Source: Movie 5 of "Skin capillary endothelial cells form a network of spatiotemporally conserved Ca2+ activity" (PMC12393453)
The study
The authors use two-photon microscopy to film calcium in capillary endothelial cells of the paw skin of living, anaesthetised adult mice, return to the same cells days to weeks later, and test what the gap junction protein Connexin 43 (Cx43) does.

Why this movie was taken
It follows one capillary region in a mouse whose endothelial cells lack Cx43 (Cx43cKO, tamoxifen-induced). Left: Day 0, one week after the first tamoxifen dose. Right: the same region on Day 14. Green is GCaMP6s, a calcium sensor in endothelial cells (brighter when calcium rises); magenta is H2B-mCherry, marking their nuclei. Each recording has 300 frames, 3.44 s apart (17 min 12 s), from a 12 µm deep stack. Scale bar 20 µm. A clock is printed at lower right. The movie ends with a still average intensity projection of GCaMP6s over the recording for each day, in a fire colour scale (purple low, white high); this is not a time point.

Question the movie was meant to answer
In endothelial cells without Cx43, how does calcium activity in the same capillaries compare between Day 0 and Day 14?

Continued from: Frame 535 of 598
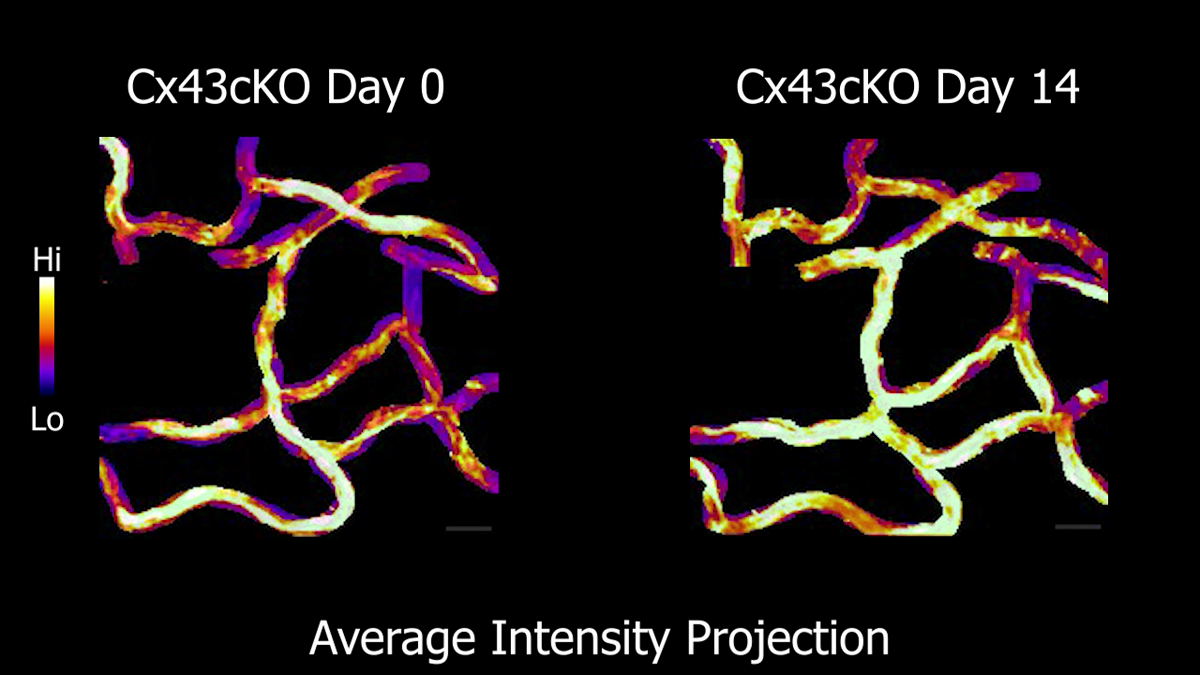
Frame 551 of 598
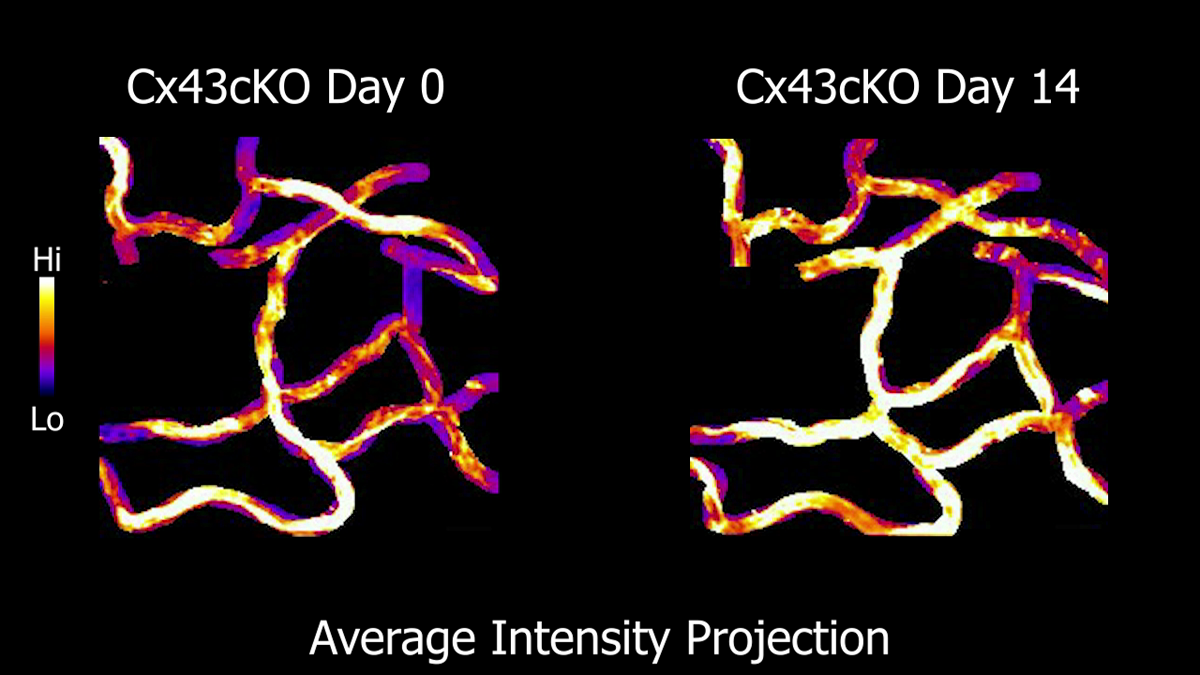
The endothelial cells show no new calcium activity, because the last time point has now gone and only the 17-minute average remains. Read on its own, it shows high average calcium on both days, with Day 14 extending it through the central vessel and nearly all its connecting branches, while the upper vessel and part of the lower loop fall to intermediate levels. Many sites therefore did not keep their level over two weeks, although the plexus itself persisted.

The average also hides differences, because its top level covers about twice as much vessel on Day 14 and is saturated there. The Day 0 lower central vessel, which lost and regained its elevation, looks nearly as high as its steady Day 14 counterpart, yet over the recording its GCaMP6s averaged about a third lower. Along the Day 0 right-hand vessel, a thin high strip runs beside low signal, probably adjoining cells with separate calcium histories. That fits weak exchange, but unequal GCaMP6s content or cell thickness could contribute, and only a Cx43-intact control could tie it to Cx43 loss.

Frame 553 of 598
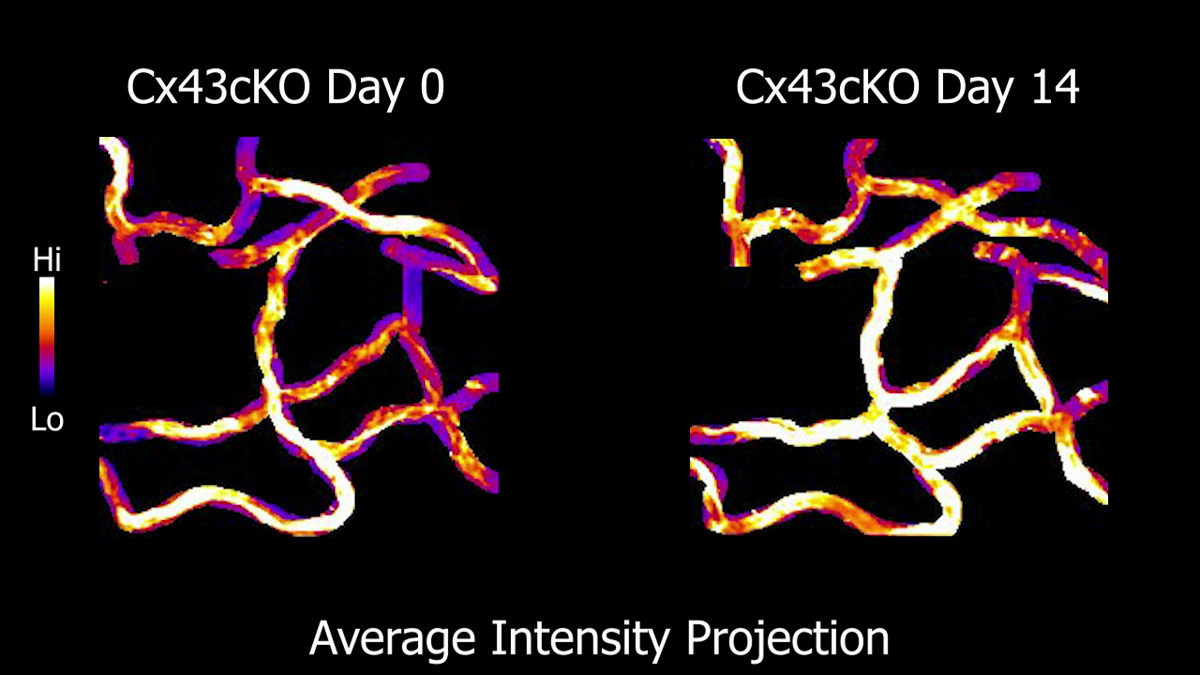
The endothelial cells show no new calcium activity here, because both images are the same fixed 17-minute averages as before and nothing in them has changed. The evidence therefore still stands where the last note left it: in this one region, Day 14 cells carry high average calcium through more of the central vessel and its connecting branches, while the upper vessel and part of the lower loop average lower than on Day 0.

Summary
Capillary endothelial cells raise calcium by store release and channel entry, then pump it back; connexins can pass calcium and IP3 between neighbours. In these Cx43cKO cells, short pulses, minutes-long plateaus and quiet periods coexisted on both days.

On Day 0, the lower central vessel rose within 20 seconds, declined from about 02:50, was raised again by 05:30, fell after 06:35 and rose again from 12:19. The lower loop's bend and bottom held high calcium until about 07:06 to 07:23 and then stayed partly raised, while its left crest stayed high. Activity converged along the central axis around 12:57, but much of it soon faded.

On Day 14, the central vessel stayed high through the final time point, 17:05, while cells around it pulsed. Cells along the right-hand vessel rose in succession near 07:44 and recovered at different speeds, and from 11:17 to 11:38 calcium swept about 60 µm along the upper vessel. Some plateaus, as on the lower right branch, still ended. The vessel layout persisted over two weeks. Continued calcium entry or release probably sustained the plateaus, but GCaMP6s cannot identify the source.

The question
The movie answers for this region: activity on Day 14 was broader and more sustained, and also redistributed. With one fixed brightness threshold on the displayed movie, about 16% of the vessel area was raised for over nine-tenths of the recording on Day 0 and about 35% on Day 14. Frames 1, 145 and 281 show the persistent Day 14 central plateau against changing Day 0 cells; frame 341 shows a brief partial convergence. The averages in frames 551 and 553 show gains in the central vessel and connecting branches, losses in the upper vessel and part of the lower loop, and some sites high on both days. In the study's companion Day 0 and Day 14 recording of normal capillaries, the same measure gave about 1% on both days, so a rise over two weeks is not simply what capillaries do. Each is a single region, display scaling may differ, and there is no pre-tamoxifen recording here, so the cause and size of the change remain uncertain.

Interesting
1. Day 14 calcium travelled along the upper vessel at about 3 µm per second (11:17 to 11:38), then the first cell recovered long before the next. Residual connexins or a paracrine signal could carry it, with clearance set by each cell. I am confident of the spread, not of the carrier. Faster imaging with purinergic or connexin blockade, plus red-cell flow measurements, could test it.

2. The Day 14 central plateau lasted about 17 minutes, far beyond the roughly one-minute upper limit reported for compound calcium events in brain capillaries (PMC10441279), suggesting continued entry or release. In the study's companion movie of other Cx43cKO capillaries, GCaMP6s fell after nifedipine but not after DMSO, so L-type channels are candidates. I am confident that the signal persisted, less so that absolute calcium was higher than on Day 0. A ratiometric sensor with nifedipine in this same region could test this.

3. Thin strips of raised signal ran beside low signal within one vessel, as along the Day 0 right-hand vessel. Adjoining cells may keep separate calcium levels. I am moderately sure; cell thickness or sensor content could contribute. Membrane labelling and single-cell IP3 uncaging in knockout and control mice would help.

